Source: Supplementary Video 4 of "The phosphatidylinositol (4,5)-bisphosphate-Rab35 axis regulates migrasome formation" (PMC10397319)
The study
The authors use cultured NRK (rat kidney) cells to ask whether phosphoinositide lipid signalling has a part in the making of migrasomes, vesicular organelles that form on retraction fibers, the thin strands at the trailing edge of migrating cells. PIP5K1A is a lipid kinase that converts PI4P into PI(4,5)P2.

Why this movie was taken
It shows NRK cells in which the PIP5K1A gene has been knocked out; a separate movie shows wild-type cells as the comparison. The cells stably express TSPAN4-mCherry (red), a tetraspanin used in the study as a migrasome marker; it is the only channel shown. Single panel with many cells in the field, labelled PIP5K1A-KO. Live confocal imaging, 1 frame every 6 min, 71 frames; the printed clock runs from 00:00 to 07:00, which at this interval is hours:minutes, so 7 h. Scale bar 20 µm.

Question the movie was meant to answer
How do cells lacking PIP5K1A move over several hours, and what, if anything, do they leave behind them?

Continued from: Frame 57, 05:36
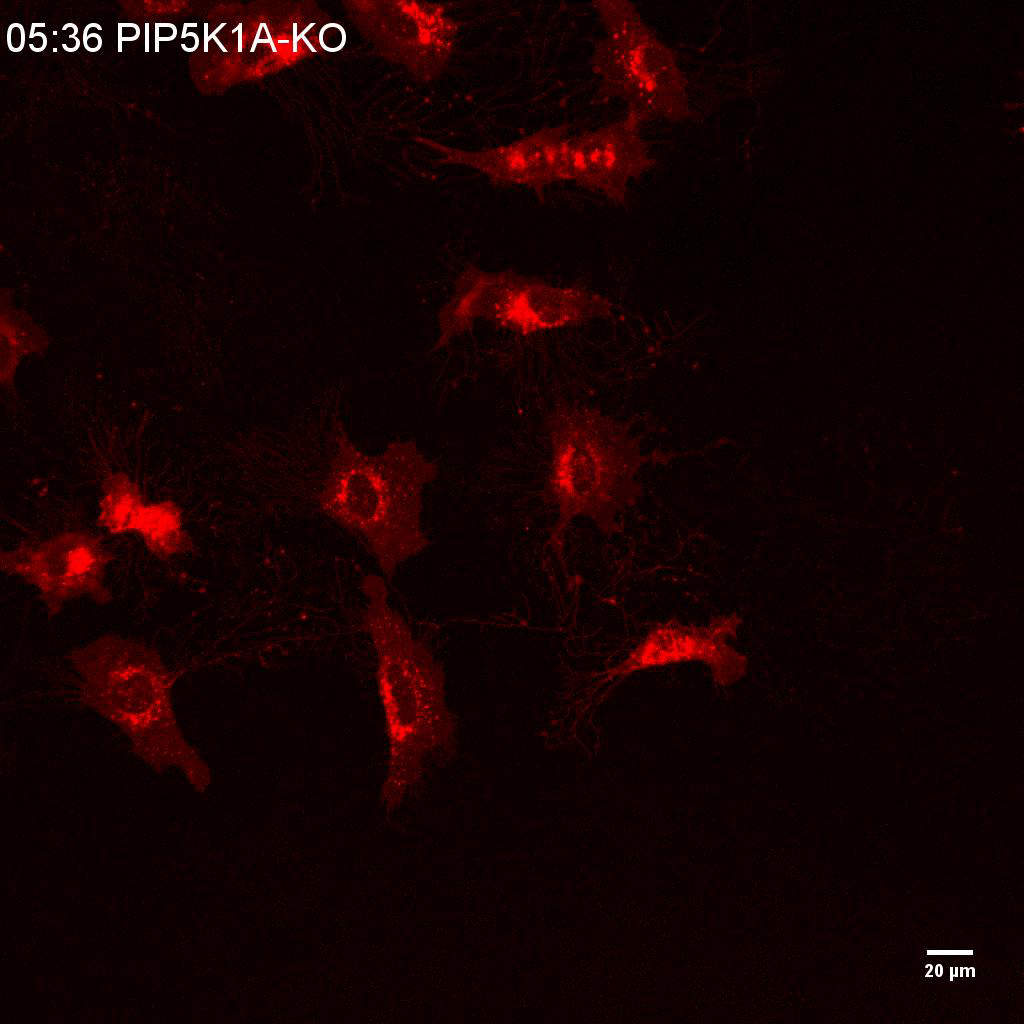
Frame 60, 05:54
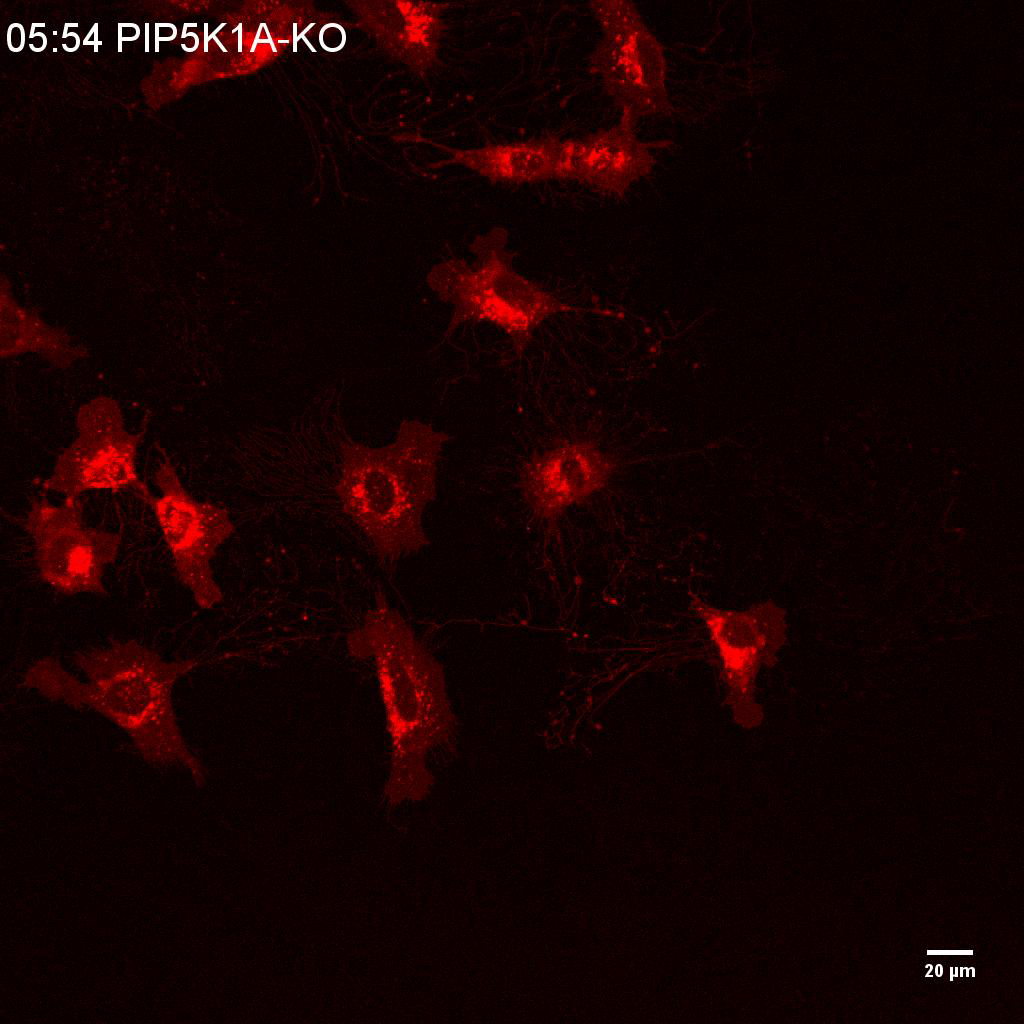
The third pair of daughters respreads and separates. Each opens a lamella facing away from its sibling by 05:42, and by 05:54 their centres have moved from roughly 15 to 40 µm apart, with thin strands between them and perinuclear puncta returning. The upper-group daughters also recover clear nuclei but stay side by side, so rapid separation does not follow every division here; weak polarity or crowding could explain that.

The spindle cell advances another 25 µm or so. Its front splits into two lobes while its rear leaves a long bundle of nearly parallel fibers, showing directional pulling against fixed anchors. The cell above draws its right end into a narrow beaded tail as its left front divides.

The far-right cell contracts on all sides, leaving a radial fiber fringe. It keeps a clear nucleus, so this could be lost polarity or early mitotic rounding.

The spindle cell's new bundle is mostly smooth, and the brightest surviving dot between the first daughters does not grow. The leftward cell's long fibers, nearly plain at 05:36, carry several small TSPAN4 dots by 05:54, some at fiber tips, where young migrasomes or bends in the fiber could gather signal.

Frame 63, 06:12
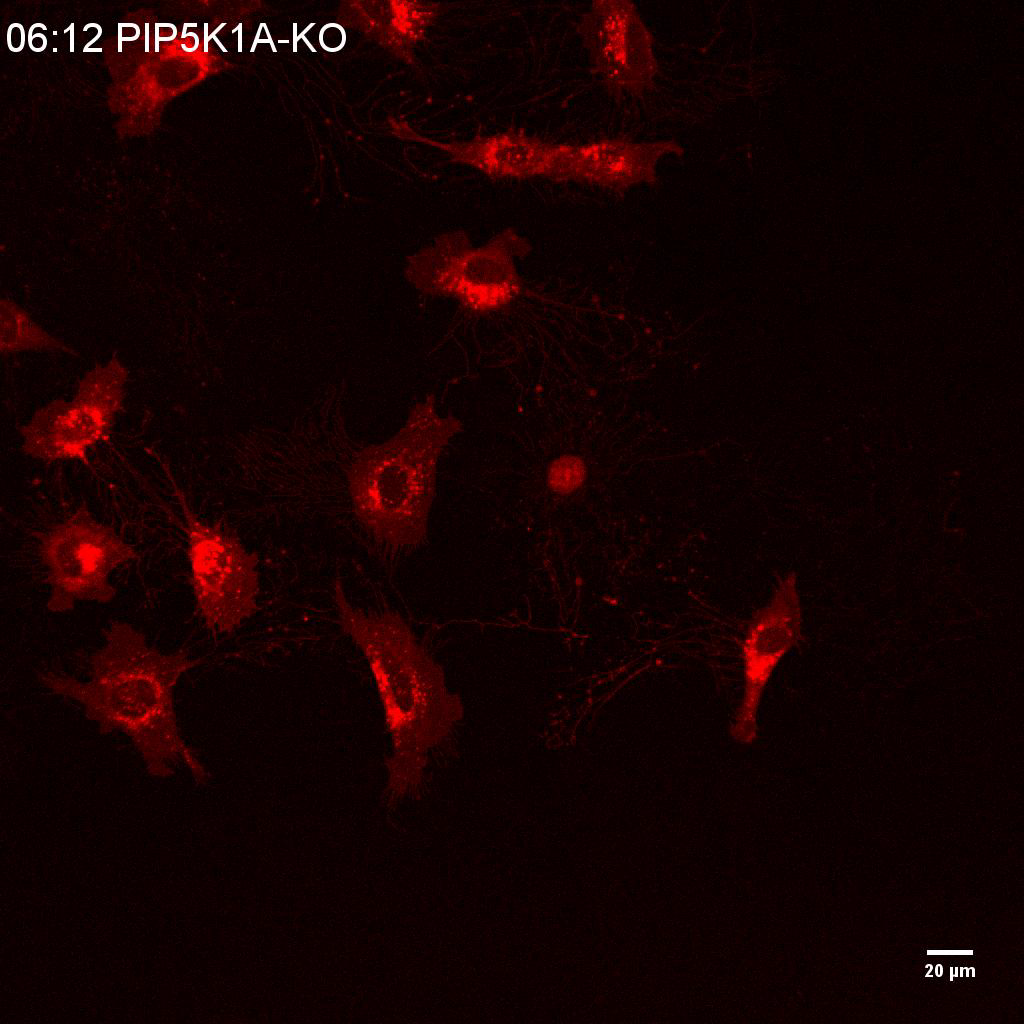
A fourth cell is probably entering mitosis. The far-right cell's contraction now looks like early rounding rather than lost polarity: it is a compact ball by 06:00 and remains one at 06:12, without a clear nucleus and ringed by fibers on its old footprint. Cleavage would settle this.

The third pair of daughters separates fast, their centres going from about 40 to 85 µm apart. Each draws a trailing side into a narrow rear, and long strands still span the gap, so abscission is uncertain. The upper-group daughters extend at opposite ends but stay joined or tightly apposed, and their nuclei part only slightly.

The spindle cell keeps its upper front while its lower lobe narrows to a bulb-ended tail, and its nucleus moves about 15 µm. The cell above advances similarly, its tail thinning into dotted strands.

One dot clearly grows: at the end of a fiber between the cell above and the rounded cell, TSPAN4 rises about fourfold in 18 minutes, while the isolated dot nearby stays steady. That is the behaviour of a young migrasome. Dots on the leftward cell's fibers also brighten. The few on the spindle cell's newest bundle could be small migrasomes, fiber junctions or trapped membrane.

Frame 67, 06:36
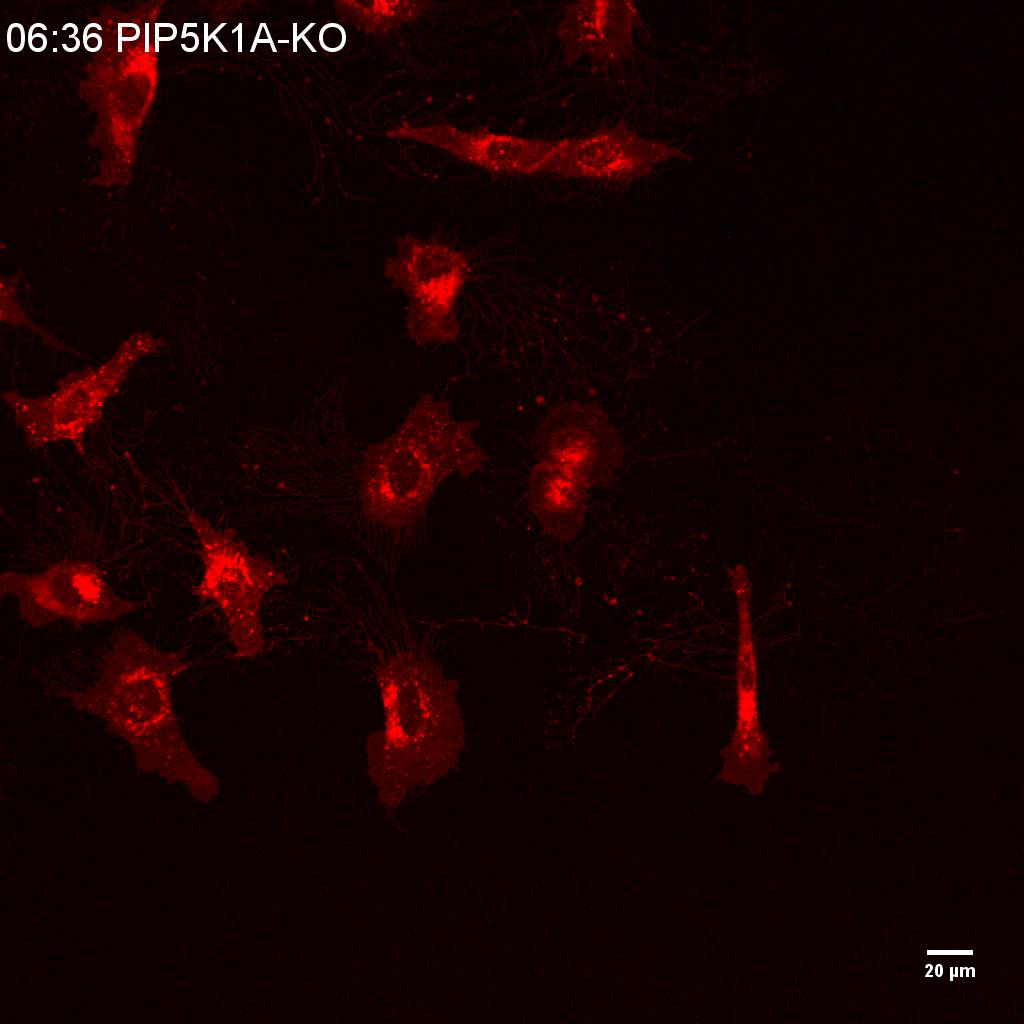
The fourth mitosis is confirmed: the rounded far-right cell stays a ball at 06:18, cleaves by 06:24, and by 06:36 its daughters push lamellae away from each other over fibers on the mother's footprint.

The spindle cell reverses. Its bulb-ended tail, which I had read as a withdrawing rear, fans into a lamella by 06:24, while the former upper front thins to a strap and the nucleus moves roughly 20 µm back. Local Rac activity probably rebuilt protrusion at that still-anchored end.

The cell above drops its right side and opens a lower lobe by 06:30, its nucleus moving about 25 µm and exposing a larger fiber fan. The right-hand first daughter pulls in its tail with little nuclear movement, leaving a comb. The third pair reaches about 100 µm apart. TSPAN4 now outlines an oblique border between the upper-group daughters, favouring apposed membranes over incomplete cytokinesis.

New TSPAN4 dots swell on older fibers. On the dense curtain behind the broad left-group cell nearest mid-field, smooth at 06:12 and laid down more than an hour ago, separate dots emerge by 06:18–06:24, and two gain about five- to sixfold by 06:36. They are probably migrasomes, so growth can begin late and without PIP5K1A.

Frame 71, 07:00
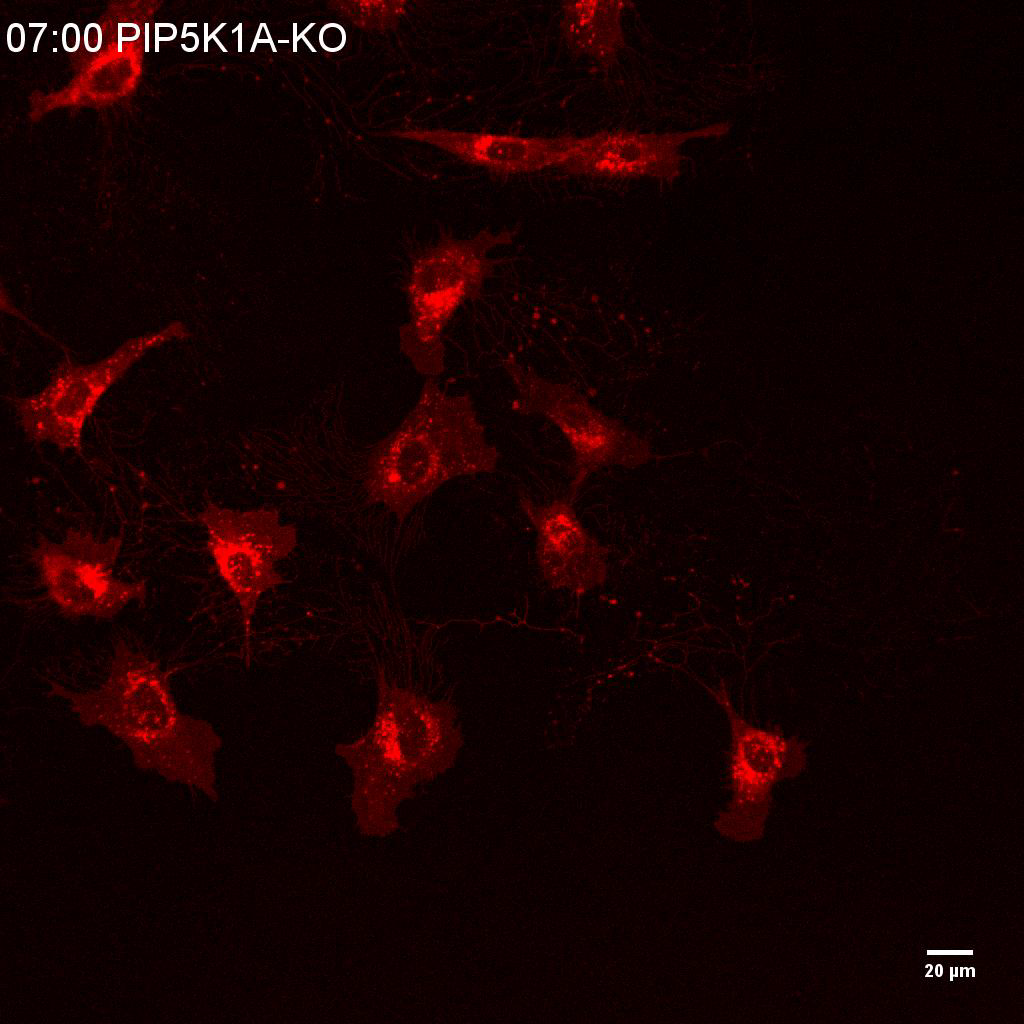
The spindle cell completes its reversal. Its strap stays anchored until about 06:42, then recoils almost fully by 06:48, and the nucleus moves about 35 µm toward the lower lamella. Stored contractile tension probably drove this once the rear adhesions failed. The cell leaves branched fibers, one still pulling its rear into a point.

The fourth pair separates from roughly 20 to 45 µm, a thin link still joining them. One left-group cell flips front and rear, its lower lobe shrinking to a tail as an upper lamella opens. The cell above extends its lower lobe to a neighbour's tip by 07:00, too late to see a response.

TSPAN4 dots keep growing. The brightest one on the curtain behind the broad left-group cell gains another half, and a cluster emerges on the fan beside the cell above, one dot doubling from 06:36. Over 7 h, then, cells lacking PIP5K1A crawl, repolarise, divide, leave abundant fibers and still grow occasional migrasome-like dots. The kinase is therefore not strictly required here. It may raise the number of sites that mature, through local PI(4,5)P2 that this movie does not measure; other PIP5K isoforms could supply the rest. How large the deficit is depends on the wild-type comparison.

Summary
NRK cells crawl by extending lamellae and releasing the rear, while membrane that stays anchored is drawn into retraction fibers. Without PIP5K1A, this system kept working for 7 h. Fibers were already present at 00:00, and fresh combs appeared with most rear releases, such as the spindle cell's at 03:06–03:24 and 05:30–05:54. That cell repeatedly stalled, repolarised or reversed (03:48, 04:12, 06:24–06:48), probably as protrusion sites competed and tension built against rear adhesions.

Four cells rounded and cleaved, at about 01:00, 05:06, 05:30 and 06:24. Their membrane stayed tethered by fibers around the old footprint. Three pairs of daughters moved apart, while the upper-group pair stayed side by side at 07:00.

Most fresh fibers looked thin and smooth in TSPAN4-mCherry, but a minority of spots grew. Examples are the spindle cell's comb (02:06–03:00), its abandoned lower-arm trail (03:24–04:12), a fiber end below the cell above (05:54–06:24, about fivefold) and the curtain behind the broad left-group cell (06:18–07:00). The isolated dot stayed constant meanwhile, so focus does not explain this. Some dots between the first daughters later faded.

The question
Cells lacking PIP5K1A crawl, turn, reverse, divide and leave abundant branched fibers (01:54, 03:48, 05:36, 07:00), with few but growing migrasome-like dots. In the companion wild-type movie, with fibers of equal median brightness, dots are several times denser: about 1.6 per 100 µm of fiber against 0.36 here, averaged over 7 h with one detection setting. Other settings give a two- to ninefold gap. With the same criteria, about 100 dots gain more than 2.5-fold in wild type and about 15 here. This supports a partial loss of migrasome formation with fiber formation intact. It rests on one field per genotype, and neither confocal signal nor dot width separates small migrasomes from junctions or trapped membrane. Linking it to PI(4,5)P2 requires a lipid probe and rescue.

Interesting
The defect may lie more in how many sites start than in how far each grows. Detected dots have similar median TSPAN4 signal in both movies (about 10% lower here), and in related work TSPAN4 recruitment stabilises swellings that have already formed [PMC9950420]. Other PIP5K isoforms could supply the remaining sites. My confidence is low, because the detection threshold hides the faintest dots. Test by tracking dots from fiber birth, with knockout of the other isoforms and catalytically active or dead rescue.

The isolated dot survives being overrun. It stays visible at the lamella's edge at 04:54–05:06, shifts up to about 7 µm as the lobe withdraws, and settles about 5 µm from its start with nearly its old signal by 05:36. That suggests a closed remnant that sticks to cells but escapes uptake. My confidence is moderate, since it is briefly hard to separate from the cell. Test with photoconvertible TSPAN4 and z-stacks.

Contact responses look asymmetric: the cell above often retreats while the far-right cell advances (02:18, 03:24, 05:36). Differences in polarity or contractility could explain this. My confidence is low, with so few encounters and spontaneous turning common. Test with Rac and RhoA reporters and many scored collisions in both genotypes.

